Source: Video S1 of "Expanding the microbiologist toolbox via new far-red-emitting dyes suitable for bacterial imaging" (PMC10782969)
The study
The authors characterise a set of far-red-emitting rhodamine and oxazine dyes on the bacteria Bacillus subtilis and Escherichia coli, asking what each dye labels, whether it is toxic, and whether it can be used for imaging living cells.

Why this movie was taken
It is a live-cell test of one dye, the oxazine KK 1905 (net charge +1, emission peak about 680 nm). B. subtilis (DSMZ347) was grown in LB for 48 h at 37°C to the death phase, so the sample may mix living and dead cells, then placed under a thin pad of LB with 0.5% agarose containing 10 µM KK 1905. The dye stays in the pad throughout. Confocal microscope, 100× oil objective, deconvolved images. Three panels, left to right: DIC (transmitted light, cell outlines), KK 1905 fluorescence (magenta to violet on black), and their merge. The clock at bottom left runs from 0 to 285 min. Scale bar 5 µm.

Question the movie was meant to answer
In the continued presence of KK 1905, which cells carry the dye signal, and what do labelled and unlabelled cells do over time?

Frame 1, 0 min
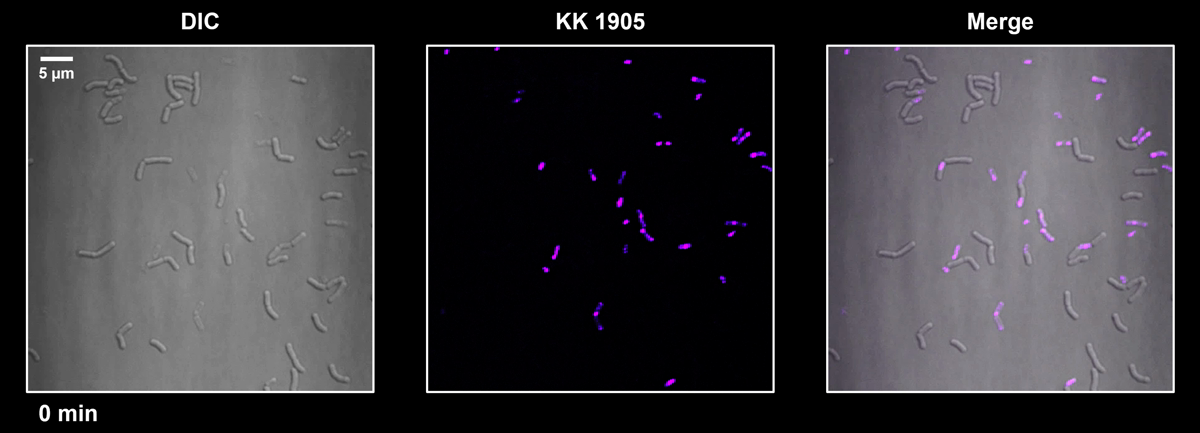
*Bacillus subtilis* is a Gram-positive rod whose thick peptidoglycan wall surrounds a single membrane. An intact, energised membrane controls what enters the cytoplasm, and a growing cell elongates, divides at mid-cell and often stays attached to its sister as a chain. After 48 h these cells have exhausted their medium, so starved survivors probably lie beside dead cells with leaky membranes or autolysin-damaged walls, and perhaps some spores. The pad now supplies fresh LB along with KK 1905, testing who takes up the dye and who can resume growth beside it.

At the start the population is already split. Most rods, single or in short, bent chains, have crisp DIC outlines and no clear dye, while a minority carry KK 1905. Several labelled bodies are faint in DIC, as expected of cells that have lost dense cytoplasm. In one chain near the centre an end cell is labelled and its neighbour is not, so uptake depends on the state of each cell. Within labelled cells the dye forms bright patches on a dimmer body, perhaps bound to collapsed nucleoid or cytoplasm.

Lost barrier function is my leading explanation. However, a monocationic dye could also be drawn into energised cells by membrane potential, and a single frame cannot establish viability; growth will be the test.

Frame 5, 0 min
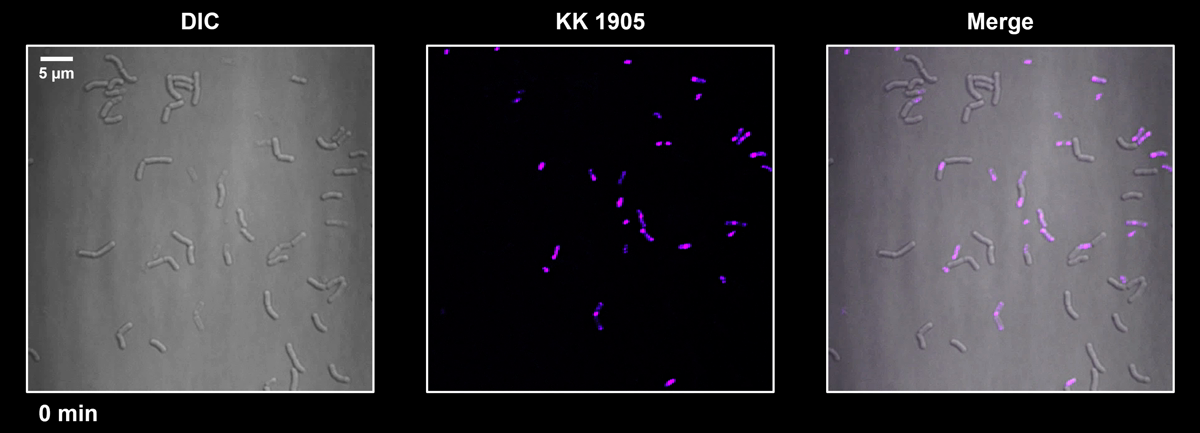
The clock still reads 0 min and neither growth nor dye uptake has advanced, so these frames record the same starting state and say nothing yet about viability or how fast KK 1905 enters.

A closer look at the chains does sharpen one point. In the L-shaped chain the dye fills a short stretch, about 1.8 µm long, at the bend, with unlabelled cytoplasm on both sides. In the chain near the centre the pattern is reversed, with dye in both end segments and none detectable in the middle. *B. subtilis* sisters can stay joined by wall after a septum has sealed their membranes apart. These abrupt boundaries therefore probably mark completed septa, allowing one compartment to fail, or to take up dye for another reason, while its attached sister still excludes it.

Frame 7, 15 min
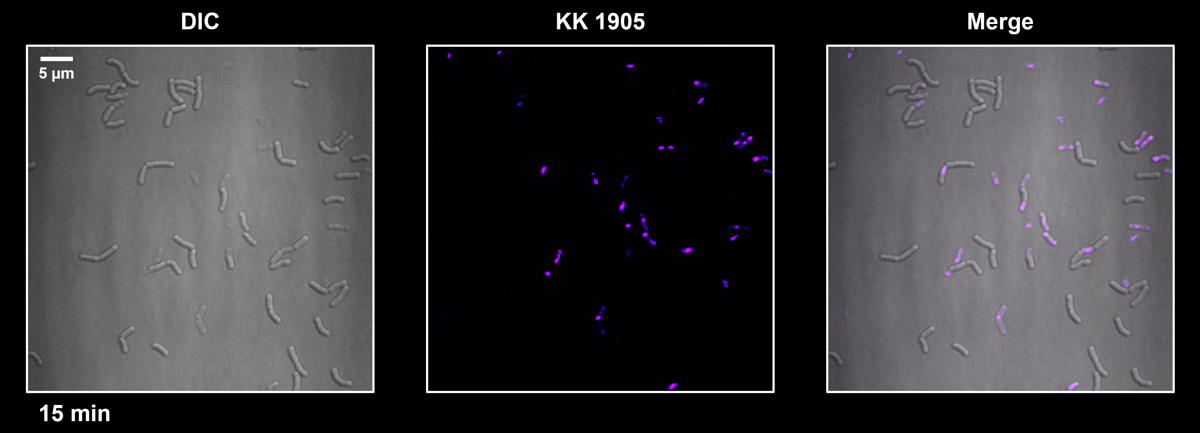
The unlabelled rods keep KK 1905 out through 15 min of contact with the dye, and neither they nor the labelled cells have visibly elongated or divided. In rich medium at 37°C, exponentially growing *B. subtilis* can double in about 20 min. The unlabelled survivors are therefore probably in lag, rebuilding the ribosomes and metabolism they ran down during starvation before wall synthesis can lengthen them. Their lack of growth does not yet mean they are dead.

The dye stays in the same compartments, and the sharp boundaries within the bent chains persist, which supports sealed septa between sisters. No unlabelled cell has clearly become labelled. Dye entry was thus mostly complete in the permissive cells before imaging began, rather than a slow leak into every cell. Labelled bodies dim together, by roughly a quarter in most and by about half in the weakest, including the upper end cell of the central chain, but bleaching or a small focus change could explain this without dye export.

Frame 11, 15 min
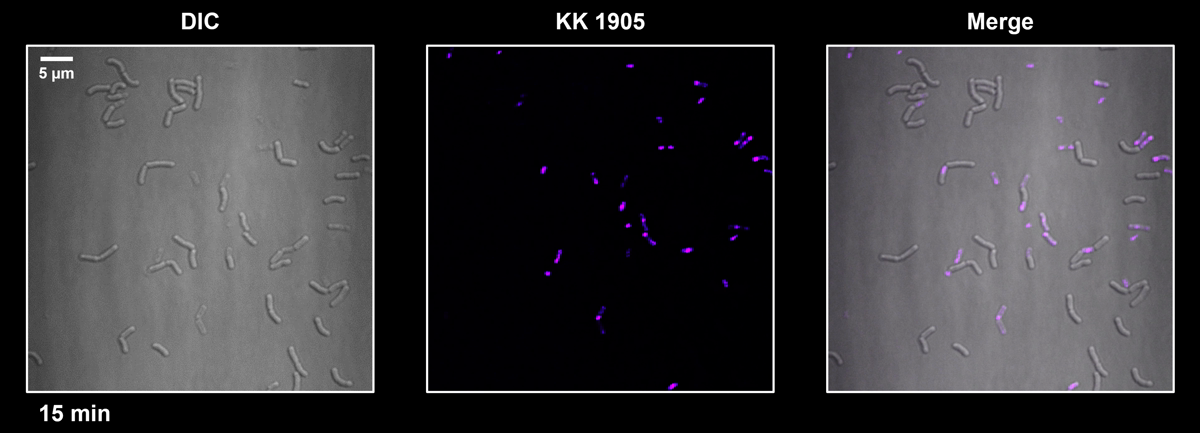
The clock still reads 15 min. The rods have not grown and no cell has gained or lost KK 1905, so this is the same moment, and it cannot tell us whether the earlier dimming was bleaching or real dye loss.

The labelled cells do show that uptake is graded rather than all-or-none. Some carry only a faint trace, some are bright throughout, and others, such as the bent labelled pair below the central chains, hold one compact bright spot about 1 µm long beside a much dimmer body. A simple leak should fill a compartment evenly, so KK 1905 is probably binding something concentrated there, such as condensed nucleoid or aggregated cytoplasm in a dead cell. The spots are also about the size of a *B. subtilis* spore, so dye bound to a spore's outer layers remains possible. Later growth would help separate these: a dead remnant should stay inert, whereas a spore could germinate and send out a rod.

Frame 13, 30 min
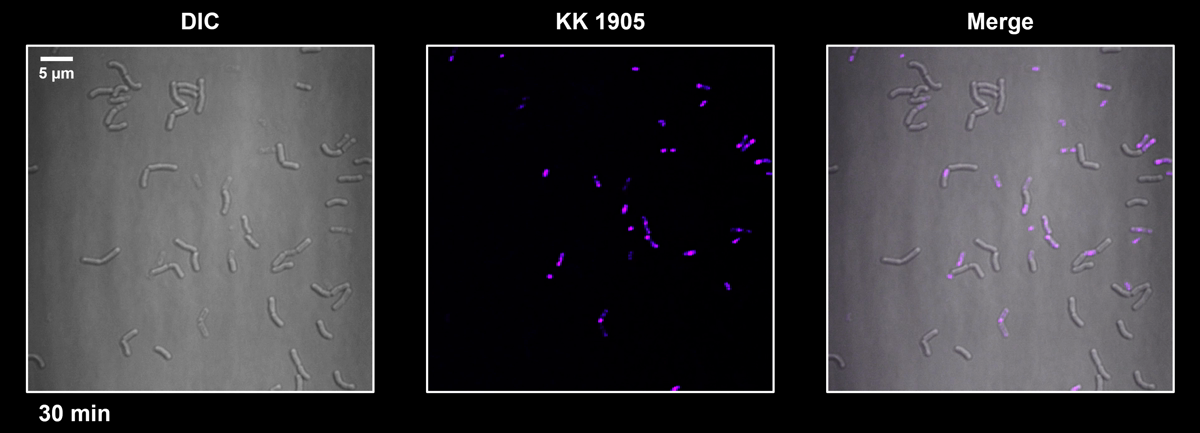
The unlabelled rods still appear to be in lag. After 30 min on fresh LB none has clearly lengthened or divided; a few arms may be 0.1–0.2 µm longer, which is close to the measurement limit. All still lack clear KK 1905, so half an hour of exposure has not visibly breached their barrier. Rods starved for 48 h can plausibly need longer than this to restart full protein and wall synthesis, so dye toxicity is not yet needed to explain the delay.

The labelled compartments keep the same bright spots and dimmer bodies, with only a shared drift of the whole field. Most spots are as bright as at 15 min or slightly brighter, so the earlier dimming did not continue. That makes a focus change likelier than progressive bleaching or dye export. Such stable patches fit dye bound to immobile material in dead cells. Spores remain possible, since no compact spot has sent out a rod but outgrowth could take longer than this.

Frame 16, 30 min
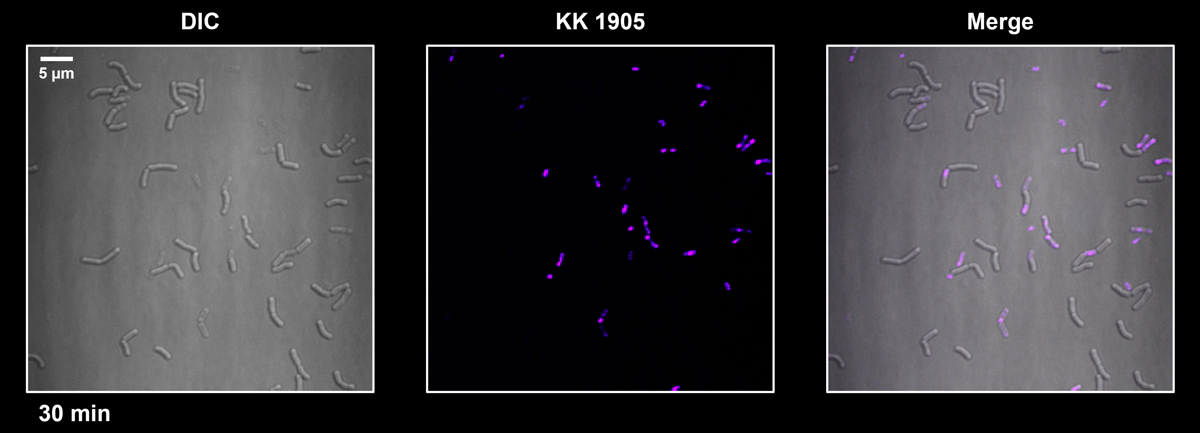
The clock still reads 30 min. No rod has lengthened or divided and KK 1905 has not moved between compartments, so this is the same moment and adds nothing about the length of the lag.

The labelled population does look more mixed than my emphasis on faint bodies suggested. Some labelled cells are nearly invisible in DIC, as expected once cytoplasm has leaked or been digested. However, the labelled pair beside the central chain still has crisp rod outlines, so loss of density is not required for uptake. These may be cells whose membrane failed recently, before autolysins and proteases cleared their contents. Alternatively, they may be intact, energised cells drawing in the cationic dye, which keeps that explanation open for this subset. If they are dead, they should stay the same length or fade in DIC as unlabelled neighbours resume growth; elongation while labelled would argue against it.

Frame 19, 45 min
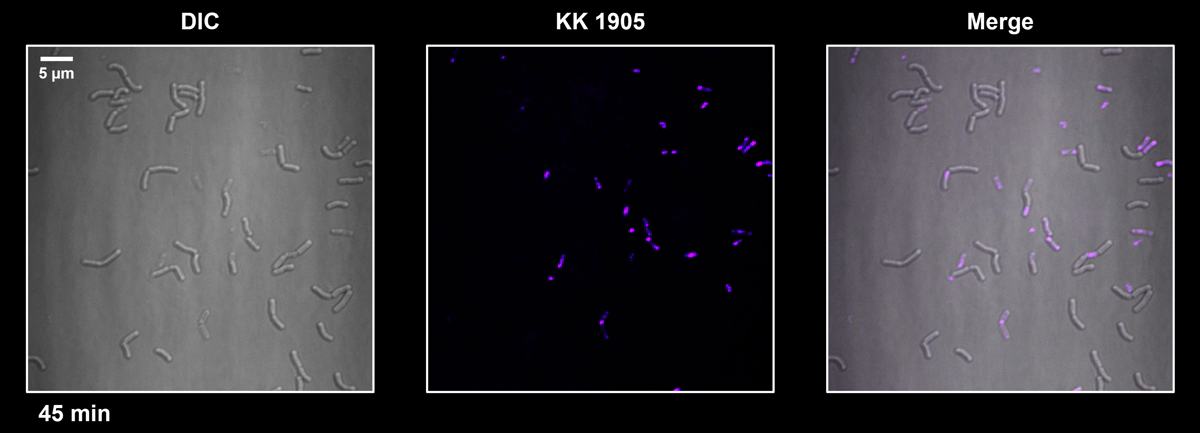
Some unlabelled rods may already be making wall, but very slowly. After 45 min on fresh LB several arms are about 0.2–0.3 µm longer than at the start, while the labelled rods keep their length; no new constrictions are clear, and the unlabelled cells still lack clear KK 1905. A gradual exit from lag is the simplest reading, because rods starved for 48 h must rebuild ribosomes and energy supply before wall synthesis can lengthen them quickly. Partial inhibition by the dye would look the same so far.

The labelled pair with crisp outlines has not elongated, but this is a weak test of death while its unlabelled neighbours have gained so little. Dye remains in the same compartments, including a bright segment flanked by unlabelled ones in the chain right of centre, so no spread between attached sisters is visible. Many labelled compartments look weaker as a slight haze appears around the cells, so a focus or background change is likelier than dye export.

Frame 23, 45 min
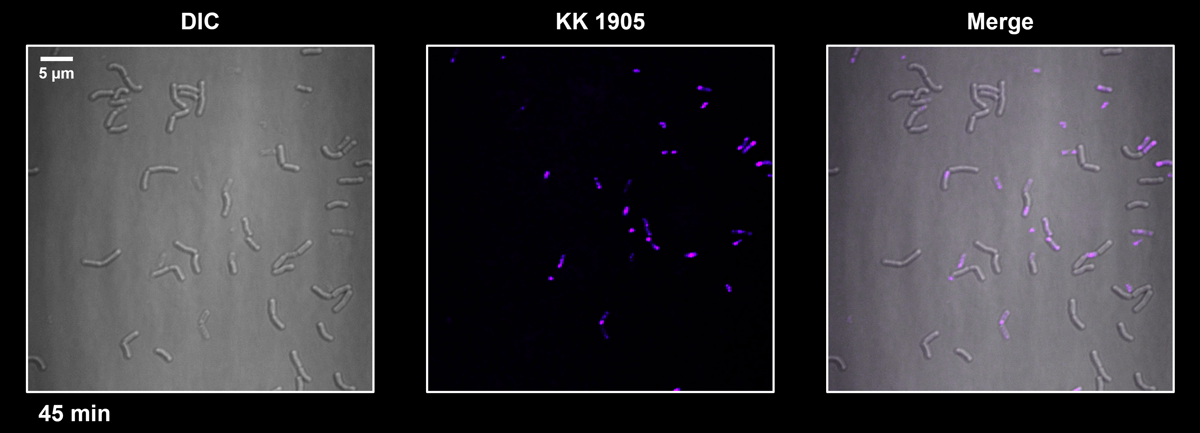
The clock still reads 45 min. No rod has lengthened or divided and KK 1905 has stayed in the same compartments, so this is the same moment and adds nothing about how long the lag will last.

The labelled bodies do narrow what the dye may be binding. In the faint bent pair low in the field, the brightest spot sits at the bend, where the two cells probably meet, and weaker spots lie toward the outer ends. The crisp labelled chain right of centre carries several beads along its length. *B. subtilis* normally makes one endospore per cell, so spores do not easily explain these beaded bodies, although they remain possible for isolated compact spots. Condensed nucleoid or clumped cytoplasm still fits. A further guess is anionic membrane lipid such as cardiolipin, reported in other work to be enriched at *B. subtilis* poles and septa, which could attract a cationic dye. None of these sites by itself establishes whether the cell is dead.

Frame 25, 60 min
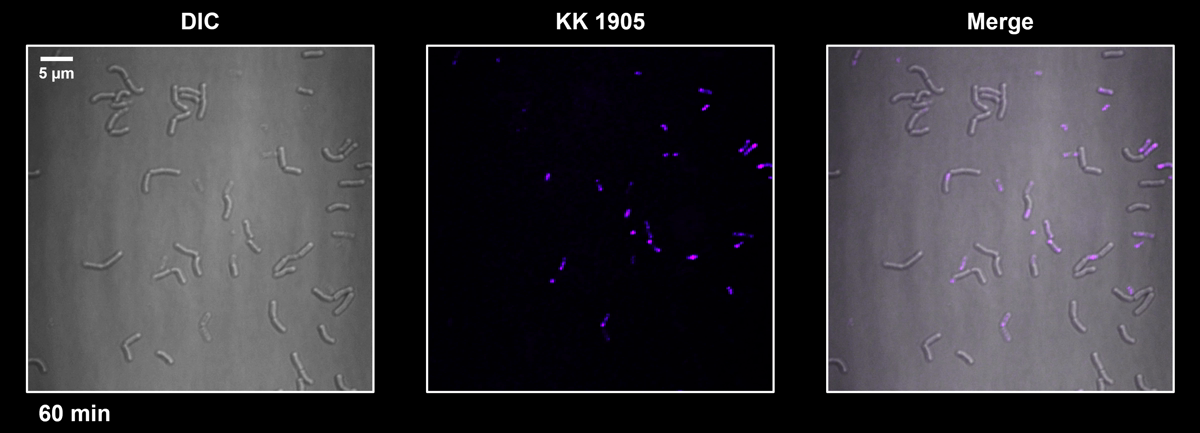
The unlabelled *B. subtilis* rods are elongating, but extremely slowly. After 60 min on fresh LB, long enough for about three doublings at the exponential rate, they have gained only about 0.2 µm, or 7% of their starting length, once the shared drift is allowed for. They still lack clear KK 1905. Wall synthesis has therefore probably begun in cells whose ribosomes and energy supply are not yet restored. A largely non-viable unlabelled population is now unlikely, although slowing by the dye remains possible.

The labelled rods keep their length, and no dye has spread to a sister. In the central chain, the nearly transparent upper cell carries only a trace of dye, while the brightest spot lies in the denser-looking lower end. Signal may therefore depend partly on how much binding material remains once the barrier fails, with emptied ghosts retaining little. The weakest bodies, including those in the upper-left area, look dimmer again, which could reflect gradual loss of that material, but focus or bleaching could do the same.

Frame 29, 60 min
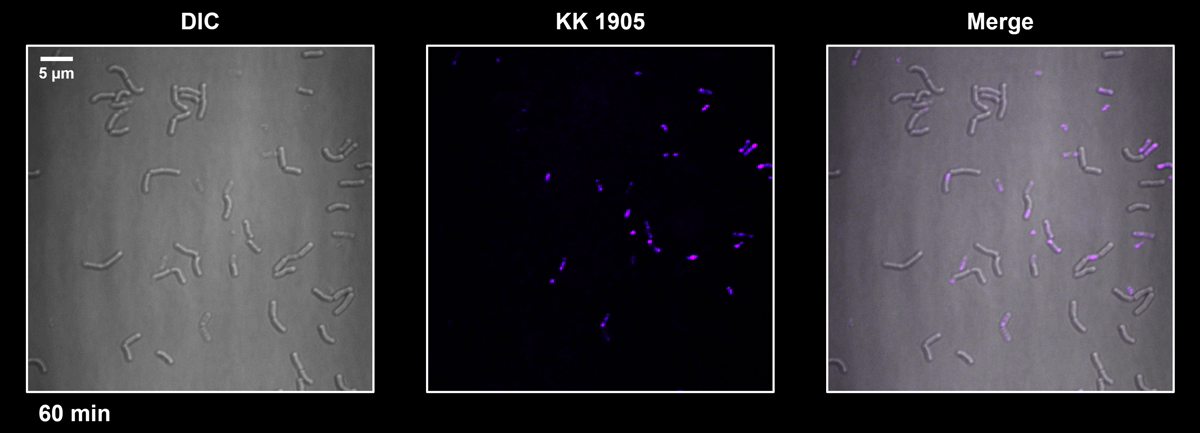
The clock still reads 60 min. No rod has lengthened or divided since the previous frames at this time and KK 1905 has stayed in the same compartments, so this is the same moment and adds nothing about why growth is so slow.

Two labelled bodies near the centre do bear on what the dye marks. The compact bright spot just below the central chain has almost no DIC body around it. A dormant *B. subtilis* spore has a dehydrated core and should be strongly refractile, so this spot is more probably dye bound to the remnant of a lysed cell than to a dormant spore. The short rod beneath it has a dense, unlabelled body, and its weak dye lies over a pale cap at the upper end. That cap is probably a separate failed compartment, a small dead sister still attached by wall, rather than a leak into the rod itself. Whether the dense part elongates while the cap stays the same should test this.

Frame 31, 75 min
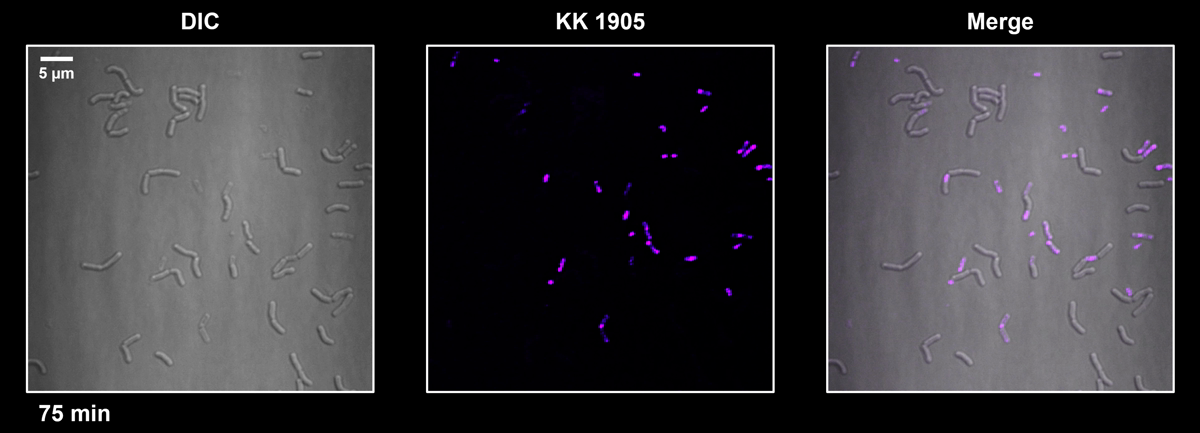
The labelled *B. subtilis* compartments have kept their dye-binding material. KK 1905 signal rises together in nearly all of them, and the weakest bodies, including those in the upper-left cluster, are visible again. This reversal argues against my 60 min suggestion that these bodies were gradually losing that material. A rise shared by separate cells, with less background haze, probably reflects better focus. Further dye binding from the pad is possible, but it would not explain the earlier dimming.

The dye boundaries have not moved: the beaded chain right of centre brightens along its existing segments without lengthening, and attached unlabelled sisters gain no clear dye. The pale cap of the short rod beneath the central spot brightens in step with the rest and shows two or three small foci, while the dense rod below it stays unlabelled. In the four-rod cluster, very faint rod-shaped outlines stand out from the clearer background, so growing cells may bind a trace of dye.

The unlabelled rods continue their slow elongation, now about 8% longer than at the start, and none has divided. Slow recovery and partial dye inhibition both remain possible.

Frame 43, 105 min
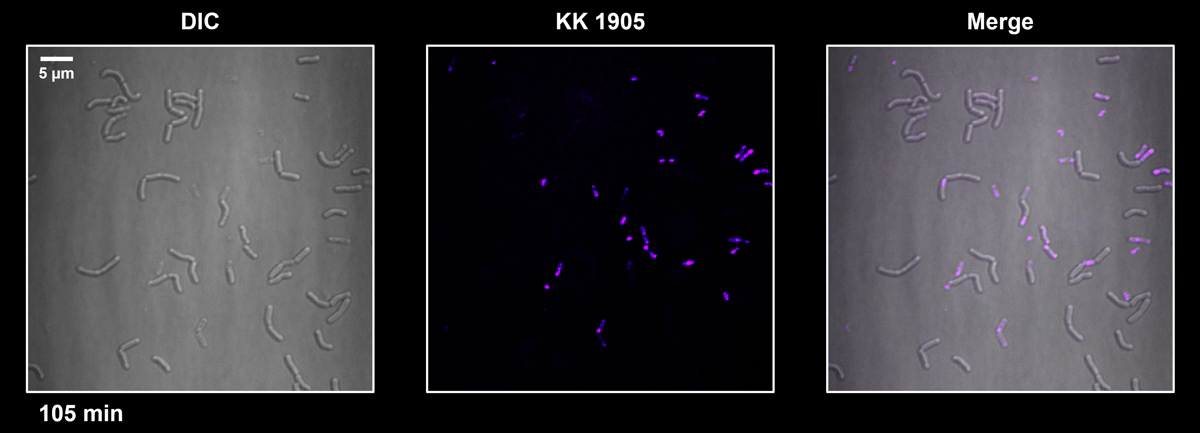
The unlabelled *B. subtilis* rods are leaving lag. By 105 min, after allowing for the field's drift, they are about 15% longer than at the start, and the pace is rising. The long unlabelled arm of the L-shaped chain near the centre-left gains roughly a tenth since 75 min, and the open V-shaped chain at far left extends as well. Slow wall synthesis resuming after starvation fits this. No new division is clear. Elongation in every unlabelled span followed argues against complete inhibition by KK 1905.

Labelled segments, including the crossed pair and the beaded chain, show no matching elongation, as expected of dead compartments. Their signal falls together at 105 min after holding fairly steady through 90 min, again more like focus than dye export. Faint rod-shaped outlines persist over the four-rod cluster on a hazier background. Those rods may bind a trace of dye at their surface, although autofluorescence or out-of-focus signal could contribute.

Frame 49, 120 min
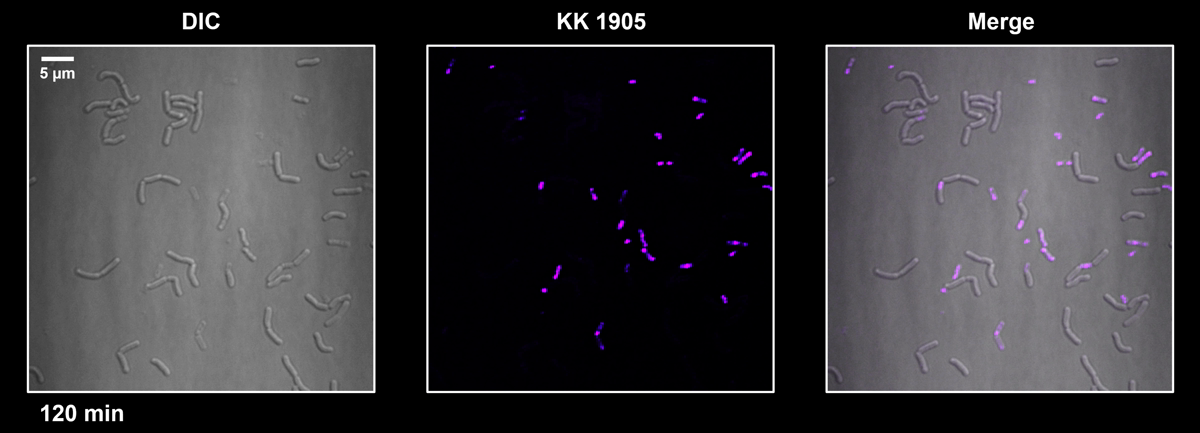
The unlabelled *B. subtilis* rods are speeding up as they leave lag. At 120 min they are about a fifth longer than at the start. The long arm of the L-shaped chain near the centre-left gains about 0.3 µm since 105 min, as does the V-shaped chain at far left. Probably more ribosomes and a restored energy supply now support wall synthesis, though the pace still corresponds to a doubling time of about three hours. No new constriction or separation is clear. Complete inhibition by KK 1905 is excluded, but slowing is not.

The labelled compartments brighten together without spreading into attached sisters, so their sealed boundaries hold. This shared rise again fits focus better than sudden uptake, and the two weak bodies in the upper-left cluster reappear. As the background clears, the faint signal over the four-rod cluster sharpens into rod outlines rather than vanishing, so trace binding by living cells remains possible. The dense part of the short rod beneath the central spot is also lengthening, while the weak label stays on its pale upper cap, as expected if the cap is a separate dead compartment.

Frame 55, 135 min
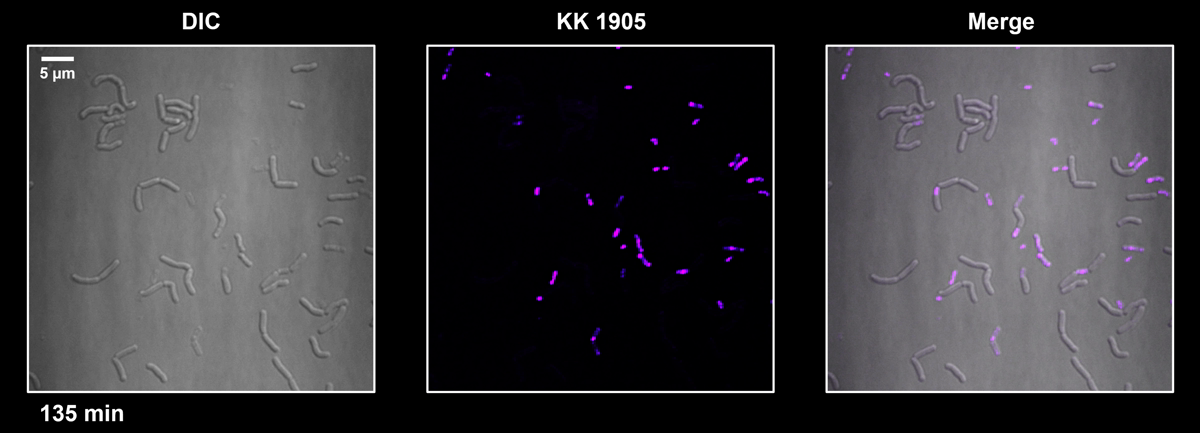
Elongation of the unlabelled *B. subtilis* rods is now obvious: they gain about 0.3 µm in 15 min and are a third longer than at the start, corresponding to a doubling time of about two hours. In the central chain the unlabelled middle lengthens and pushes the bright lower end about 0.4 µm farther from the faint upper end and toward the compact spot below. The V-shaped chain at far left and the long chain low in the field also extend beyond the shared drift.

The crossed pair and beaded chain keep their lengths, so the labelled ends of the central chain are probably passive remnants carried by a living sister. Growing cells need an energised membrane, yet these show little or no KK 1905, which weakens membrane-potential-driven uptake and favours barrier loss. The dye does not stop growth, although slowed recovery remains possible.

A very faint outline persists over the four-rod cluster, so trace surface binding is not excluded.

